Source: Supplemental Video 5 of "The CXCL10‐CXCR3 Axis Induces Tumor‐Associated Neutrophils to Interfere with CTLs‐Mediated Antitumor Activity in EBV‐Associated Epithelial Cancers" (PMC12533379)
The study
The authors ask how neutrophils behave around epithelial cancers (nasopharyngeal and gastric) with or without Epstein-Barr virus (EBV), including whether they release neutrophil extracellular traps (NETs, web-like DNA fibres carrying granule proteins), and how this affects T cells.

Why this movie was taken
It is one of eight time-lapse videos of neutrophils freshly isolated from healthy human blood. They sit in a gel of 10% Matrigel, 10% PureCol collagen and 80% test medium, covered with more test medium. The set compares supernatants of EBV-negative and EBV-positive cancer cell lines (HK1, HK1-EBV, AGS, AGS-EBV), with or without DNase I, which digests DNA. The caption gives only the number, so which condition this is, and whether DNase I is present, is not known. Green is SYTOX Green (5 nM), a DNA dye kept out of intact cells, so it marks exposed DNA or nuclei of leaky cells; grey appears to be transmitted light. Z-stacks were taken every 10 min for 4 h, which fits the 25 frames. Single panel; no printed clock or scale bar.

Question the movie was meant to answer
Do neutrophils in this medium release DNA over 4 h, and if so when, where and in what form?

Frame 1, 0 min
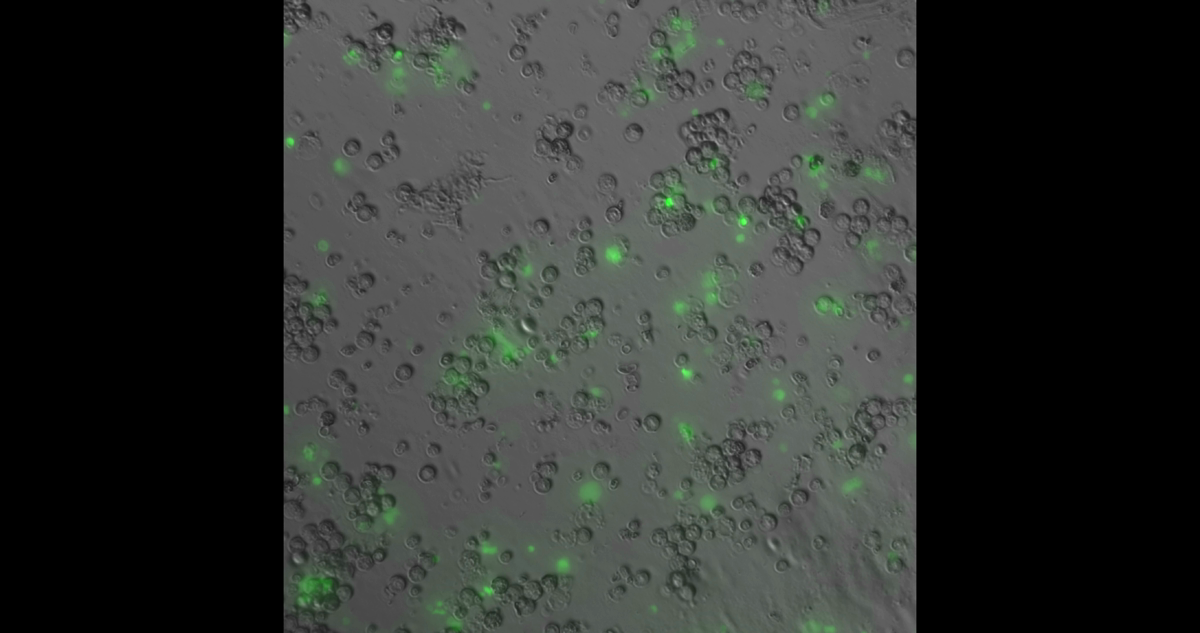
Human neutrophils, short-lived blood cells packed with granules and carrying a lobed nucleus, sit here in a Matrigel-collagen gel soaked in tumour-cell supernatant. Normally they crawl, engulf microbes and degranulate. Under strong stimulation, other work shows, they can also make NETs: oxidants and granule proteases such as elastase, often with PAD4 citrullinating histones, loosen the chromatin, the nuclear envelope fails, and DNA spills through a ruptured membrane. SYTOX Green cannot enter intact cells, so it reports that exposure, but necrotic or late apoptotic cells also stain. Spread or fibrous DNA therefore argues for NETs more strongly than a compact stained nucleus does.

At the start most neutrophils exclude the dye and are round, many already clumped; few look polarised for crawling. The smaller round bodies among them are probably residual red cells or fragments. A minority have already lost membrane integrity: some SYTOX spots are compact, like leaky nuclei, while hazier patches lie in and beside clusters, either released DNA or nuclei out of focus. A faint diffuse glow also fills part of the gel, perhaps dissolved DNA or stained material out of focus. A few pale, swollen cells with thin outlines, some beside SYTOX signal, are probably dying. This early DNA may come from isolation and embedding, so it is the baseline; new release must be judged against it.

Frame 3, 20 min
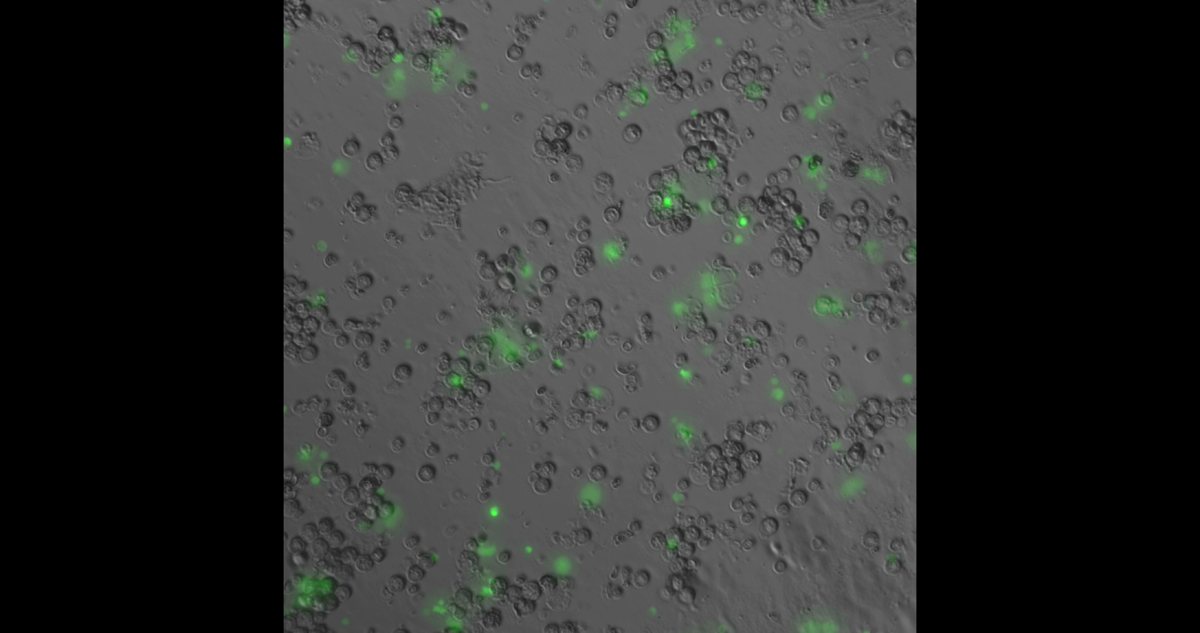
Over these 20 min a few more neutrophils lose their membrane barrier, but most still exclude SYTOX and barely move, so this is scattered cell death rather than a mass response. The diffuse glow in the gel is gone by 10 min. Dissolved DNA may have dispersed, or the focus may have settled, so that glow is no evidence of lasting NETs.

In a cluster left of centre, hazy signal has sharpened by 10 min into a compact, nucleus-sized spot; a similar spot in the large cluster, compact from the start, persists. A fainter one appears in a cluster in the lower part of the gel, and lumpy signal at the edge of the upper-left clump. Dye reaching condensed chromatin inside leaky cells would look like this, and it is not evidence of NETs. The bright spot that appears in open gel at 20 min has no obvious cell beneath it earlier, so a dying cell or free nucleus may have drifted in.

A few more cells look pale and thin-rimmed, some without SYTOX, probably swelling before they leak.

Most baseline patches keep their place and shape, without fibres extending from them, as expected of DNA held by gel or cells. One hazy patch fades, but drift out of focus explains that as well as DNase would.

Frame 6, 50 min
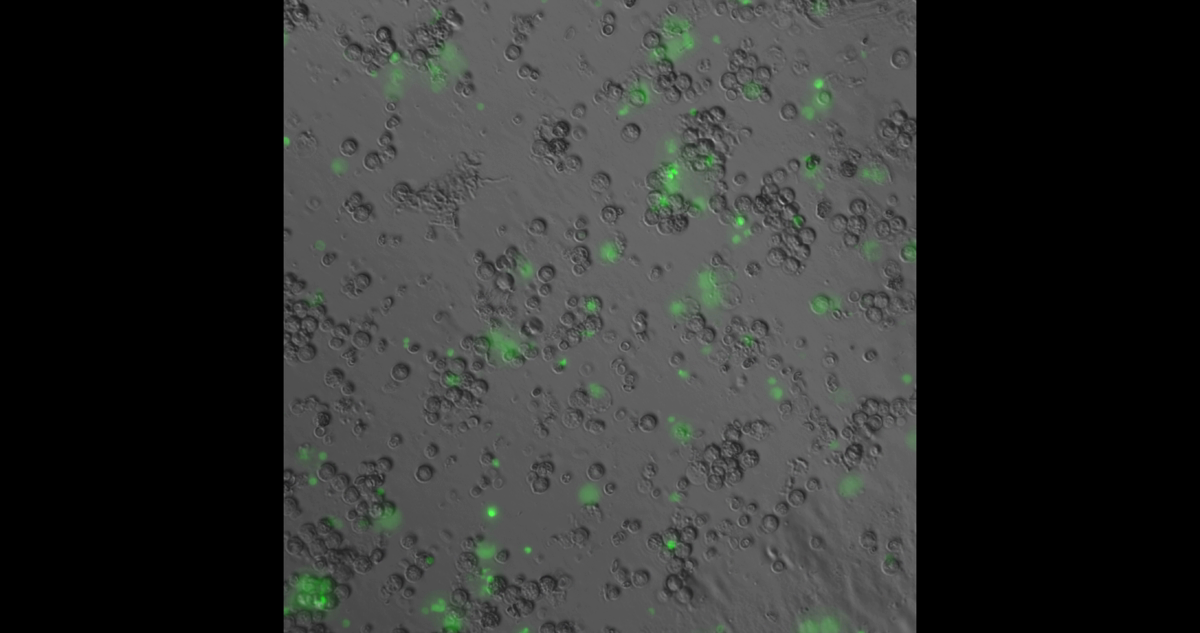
Most of the strong new membrane failures now lie in neutrophil clumps, but most cells sit there too, and a bright body also appears beside an already stained pair outside them, so crowding alone could explain the pattern. In the large cluster, a cell at the upper edge of the lower group becomes strongly SYTOX-positive within one step, between 30 and 40 min, with a lumpy signal that suggests dye on a lobed nucleus. A neighbouring clump to the lower left gains a positive cell by 50 min, and the signal in the clump low in the gel brightens.

The large cluster's first compact nucleus dims steadily and is irregular by 40 min, while the cells touching it hold their places. Its chromatin may be loosening, although a stained body could also have turned. Haze widens around it without resolvable fibres, and neutrophils facing it across the gap look rougher by 40 min: local DNA release is possible, NETs unproven. Granule contents or oxidants from dying neighbours could spread death here, but nothing in the movie reports them.

One round hazy patch low in the gel fades by 30 min and is gone by 40. Most others persist, which favours drift over general DNA digestion.

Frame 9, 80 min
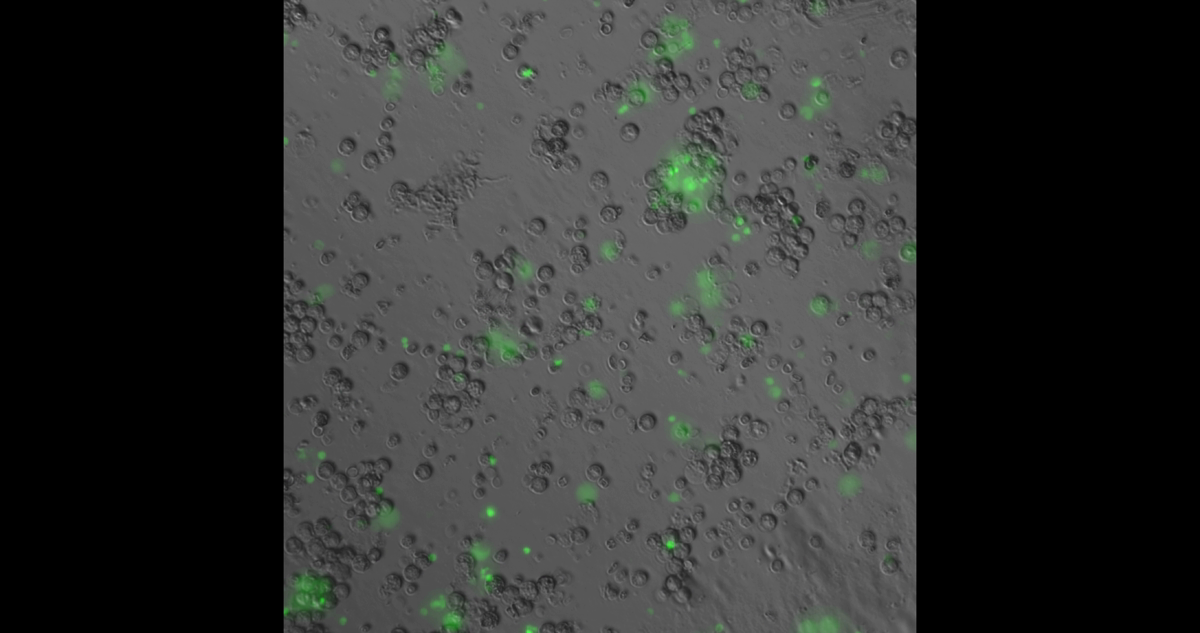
The large cluster, where SYTOX signal was already building, now undergoes the strongest change so far, an abrupt step rather than a gradual spread. Between 60 and 70 min its SYTOX signal rises by about half: broad signal and several compact spots fill the gap between its neutrophils, and both persist at 80 min. In the same step, cells on the gap's upper rim lose their smooth outlines and look granular, while the lower group stays in place. Lysis of rim cells is therefore the likeliest source. The spots fit leaky nuclei, and the haze spans several cell widths, strengthening the case for shared extracellular DNA, but without resolved strands it does not prove NETs. Haze just outside the cluster disappears in this step, so some existing DNA may also have moved inward.

Elsewhere death remains sporadic: a neutrophil in a small isolated group turns sharply positive by 60 min and stays so. Another cell brightens at 60 min, then dims, and a positive cell in a clump farther down loses most of its signal. Chromatin dispersal, movement out of focus or digestion could explain such losses. Most neutrophils still exclude the dye.

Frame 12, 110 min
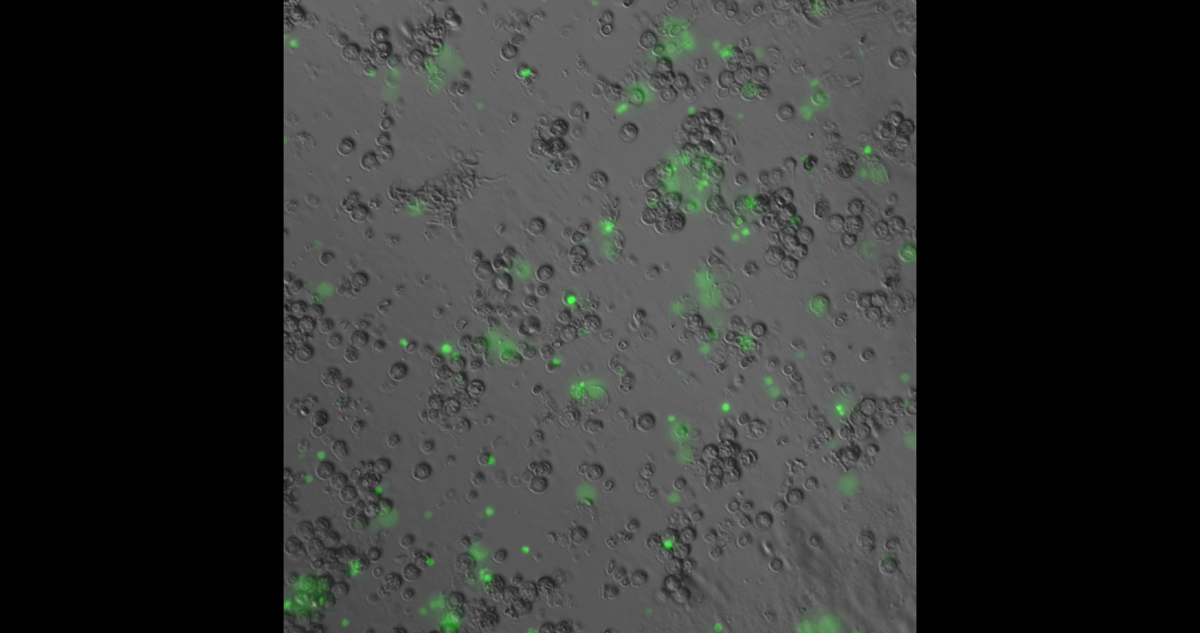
Neutrophils lose membrane integrity across the gel: new SYTOX-positive bodies appear at every step, both inside groups and in open gel. By 90 min a cell in the clump beside the large cluster has stained, and several compact spots have appeared elsewhere; more follow at 100 and 110 min. Many are single, paired or finely clustered beads, including a group beside a swollen, pale cell at 100 min. These look like condensed nuclear lobes or fragments, fitting late apoptosis or necrosis better than the decondensed chromatin of NETs. Some may have drifted in.

One site looks different. At 110 min a neutrophil stuck to the granular aggregate loses its smooth outline, and hazy SYTOX signal appears beside it in the same step, so that cell has probably lysed and spilled DNA.

The large cluster's DNA signal instead falls by about a third from 80 to 110 min and loses its brightest core. A body bright at 90 min below another positive cell also fades to haze. Chromatin dispersal, digestion or focal drift could do this, but many older hazy patches persist, arguing against uniform digestion. No strands are resolved, and most neutrophils remain sealed.

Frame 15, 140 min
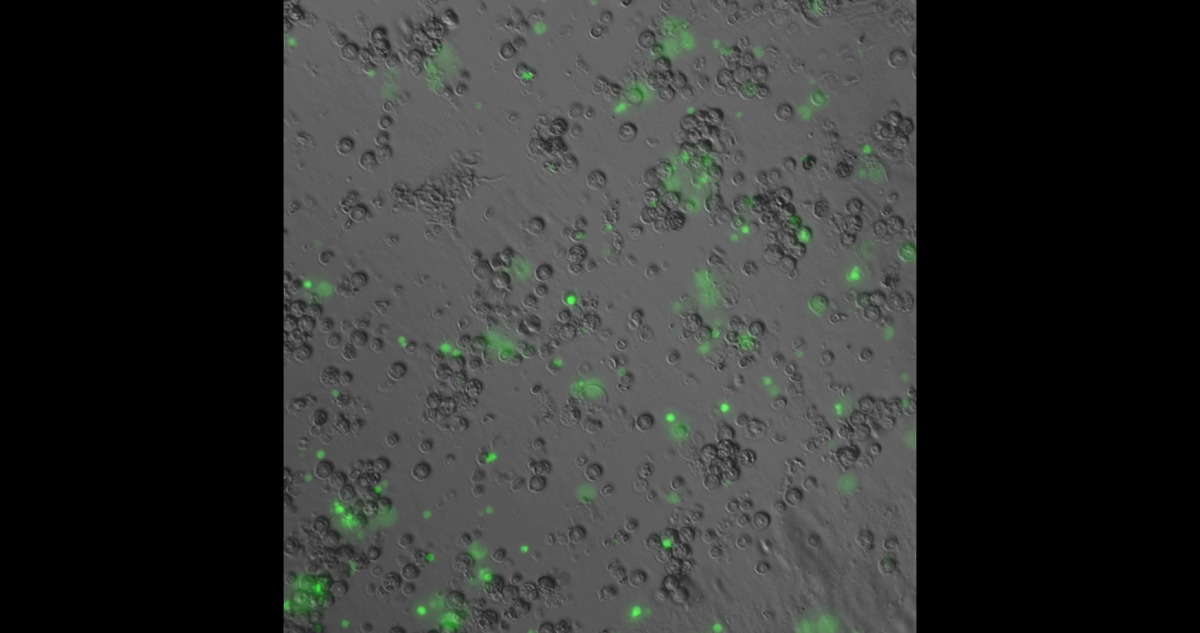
Neutrophils keep losing membrane integrity at scattered sites, and one release is diffuse and brief. At 120 min a DNA haze spreads around a small clump at the lower edge, with a new stained body beside a round cell; most of the haze is gone by 130. Spilled DNA dispersing before the gel can hold it would behave like this, although no strands are resolved.

Other events are more compact. By 130 min a clump in the lower left gains a bright, lumpy signal that spreads over more of it by 140. At 140 a cell in the clump beside the large cluster stains abruptly, as expected when a sealed membrane fails between frames. In the small group toward the right edge, one cell is faint at 120 min, bright at 130 and weaker at 140. Nearby, a bright, lobed body, at most a faint dot at 120, appears in open gel by 130; it looks like a segmented nucleus.

The SYTOX beside the granular aggregate is faint at 130 min and gone by 140 although the aggregate stays put, so that DNA dispersed, detached or was digested. The large cluster's haze dims further and most older patches persist, so widespread digestion and NETs both remain unproven.

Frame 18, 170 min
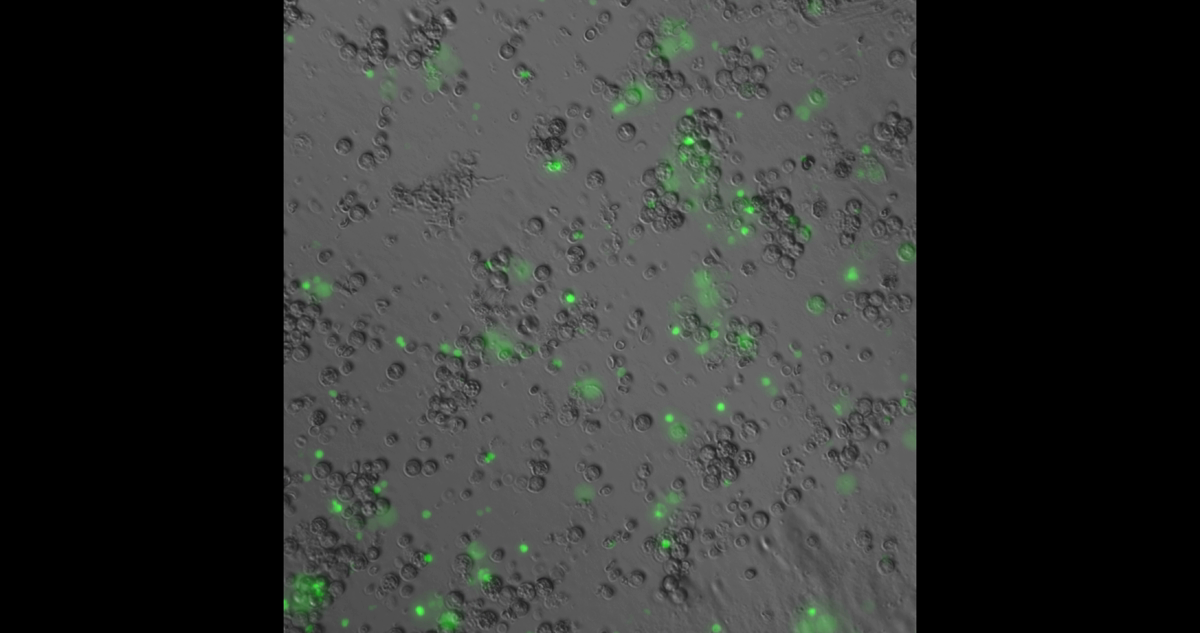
Neutrophils continue to die one by one, and the new SYTOX signals are mostly compact. A cell at the lower edge of a small clump, only faintly stained at 140 min, is bright by 150 and stays lumpy, which fits dye reaching a lobed nucleus through a failed membrane. A body beside another small group brightens more slowly, from 150 to 170 min, so either leakage can be gradual or it is settling into focus.

In the large cluster a bright spot appears abruptly in the upper group at 160 min, probably a newly leaky nucleus. The central gap stays open with its haze slowly dimming, and the cells around it barely move. Beside it, diffuse signal is joined by compact spots at 150 to 160 min, the opposite of the spreading expected of NET release. A cell bridging the two clumps crumbles into granular material by 170 min with only faint haze and one small bead, so lysis need not leave much visible DNA.

In the adjoining clump, the cell that stained abruptly at 140 min dims but keeps a cell-sized outline, perhaps as its chromatin loosens inside. A bright body low in the gel blurs and vanishes by 170, through drift, dispersal or digestion. Most older patches persist without resolved strands, and most neutrophils remain sealed.

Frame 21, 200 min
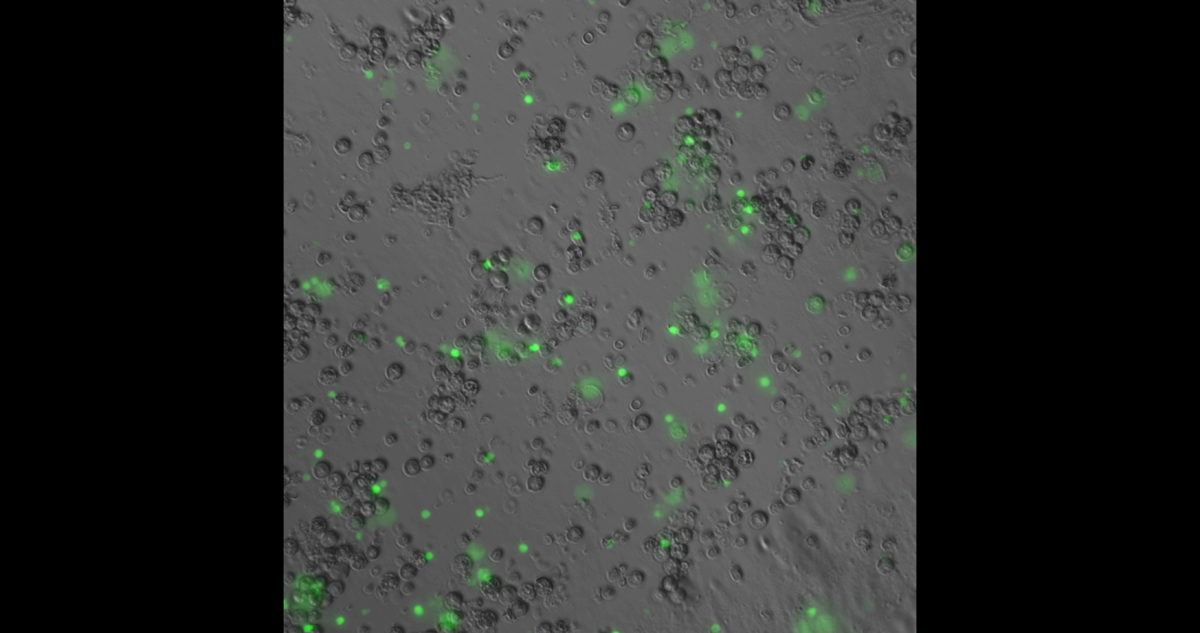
Neutrophils are still losing membrane integrity singly, and the new SYTOX signals again stay compact. Beside the central hazy patch, one body stains by 180 min and is brighter by 190; another below it, faint throughout, brightens sharply between 190 and 200. A cell in the lower-left clump and one in open gel brighten by 190. Many of these bodies are smooth, round and about half a neutrophil's diameter. Apoptosis is known to compact chromatin whereas NET formation relaxes it (PMC4115591), so late apoptosis with secondary membrane failure is probable, and no macrophages are evident to clear the corpses. Gradual brightening could also be settling into focus. A spot appearing in open gel below the upper clumps at 180 min has no obvious parent cell and probably drifted in.

The large cluster's neutrophils stay in place around the open gap, and its haze loses about another third of its signal between 170 and 200 min. A body in open gel to the right fades, as does a patch lower down. About half of the early haze patches still hold at least half their signal while others have nearly gone, so uniform digestion still looks unlikely. No strands extend from any of it.

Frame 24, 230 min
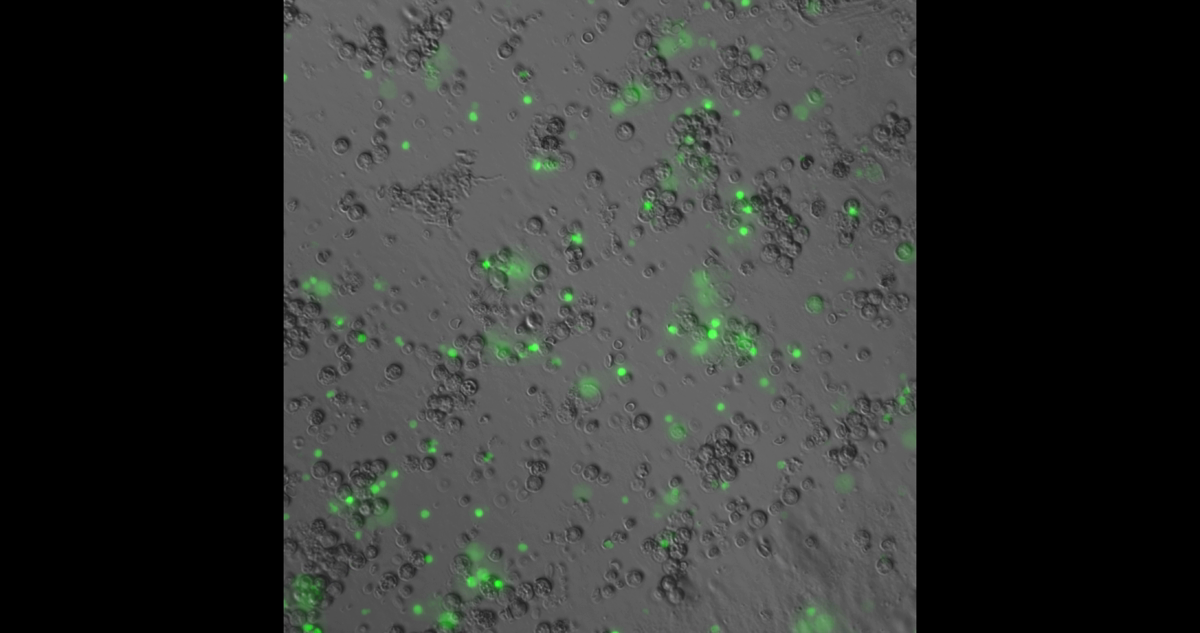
Neutrophils go on losing membrane integrity one by one, and one site now releases or exposes DNA in a more diffuse form. Beside the small group left of centre, an old haze that had been widening slowly brightens abruptly between 210 and 220 min, about doubling in area, then holds at 230, spanning more than a cell width. The round cell bordering it keeps its outline. Chromatin spilling from a ruptured cell and being held by the gel would look like this, so it is a better NET candidate than the compact spots. Still, it has no resolved strands, and a nucleus out of focus or a necrotic cell could also explain it.

Elsewhere most new SYTOX signal stays compact. In the clump right of centre, a second body appears above an earlier one by 210, and the lower one becomes intensely bright by 220, fitting dye entry into condensed nuclei. A clump low in the gel gains bright bodies at 210 and 220, new spots join the lower-left clumps, and a faint one at the large cluster's top turns bright at 230.

Several bodies in open gel dim. Only about half of the early haze patches keep half their signal, and a third have nearly gone; such uneven loss again argues against uniform digestion. Most neutrophils remain sealed.

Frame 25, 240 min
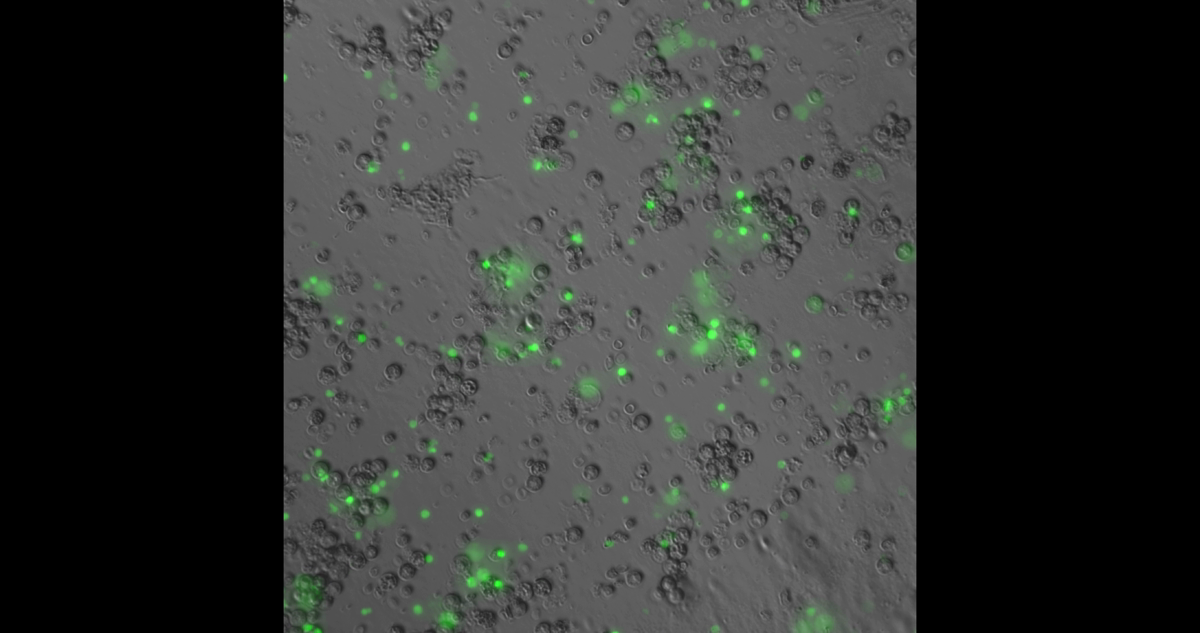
Neutrophils keep rupturing individually to the end, and this last step brings the largest rise in stained area of the movie. Left of centre, the round, smooth-edged cell bordering the haze at 230 min is replaced at 240 by granular material, with a compact SYTOX spot and haze almost half as wide again in area. Lysis would scatter contents and DNA like this, which strengthens the case for extracellular release here. That cell was still whole when the haze first flared, so it accounts for the added signal, not the earlier part. Without resolved strands, necrosis remains as plausible as a NET.

Right of centre, a hazy patch against a pale, thin-rimmed cell also brightens. Other cells stain without spreading: a sealed cell low in the gel turns bright within one 10-min step, and lobed signal appears at a cell bordering the lower-left clump and in the group at the right edge, as expected of dye reaching segmented nuclei. New beads in open gel below the upper clumps may have drifted in.

Over 4 h, asynchronous membrane failure with mostly compact nuclei dominates, with local DNA release probable at a few sites. Most neutrophils still exclude SYTOX. About half of the early haze patches keep at least half their signal, which cannot establish whether DNase is present.

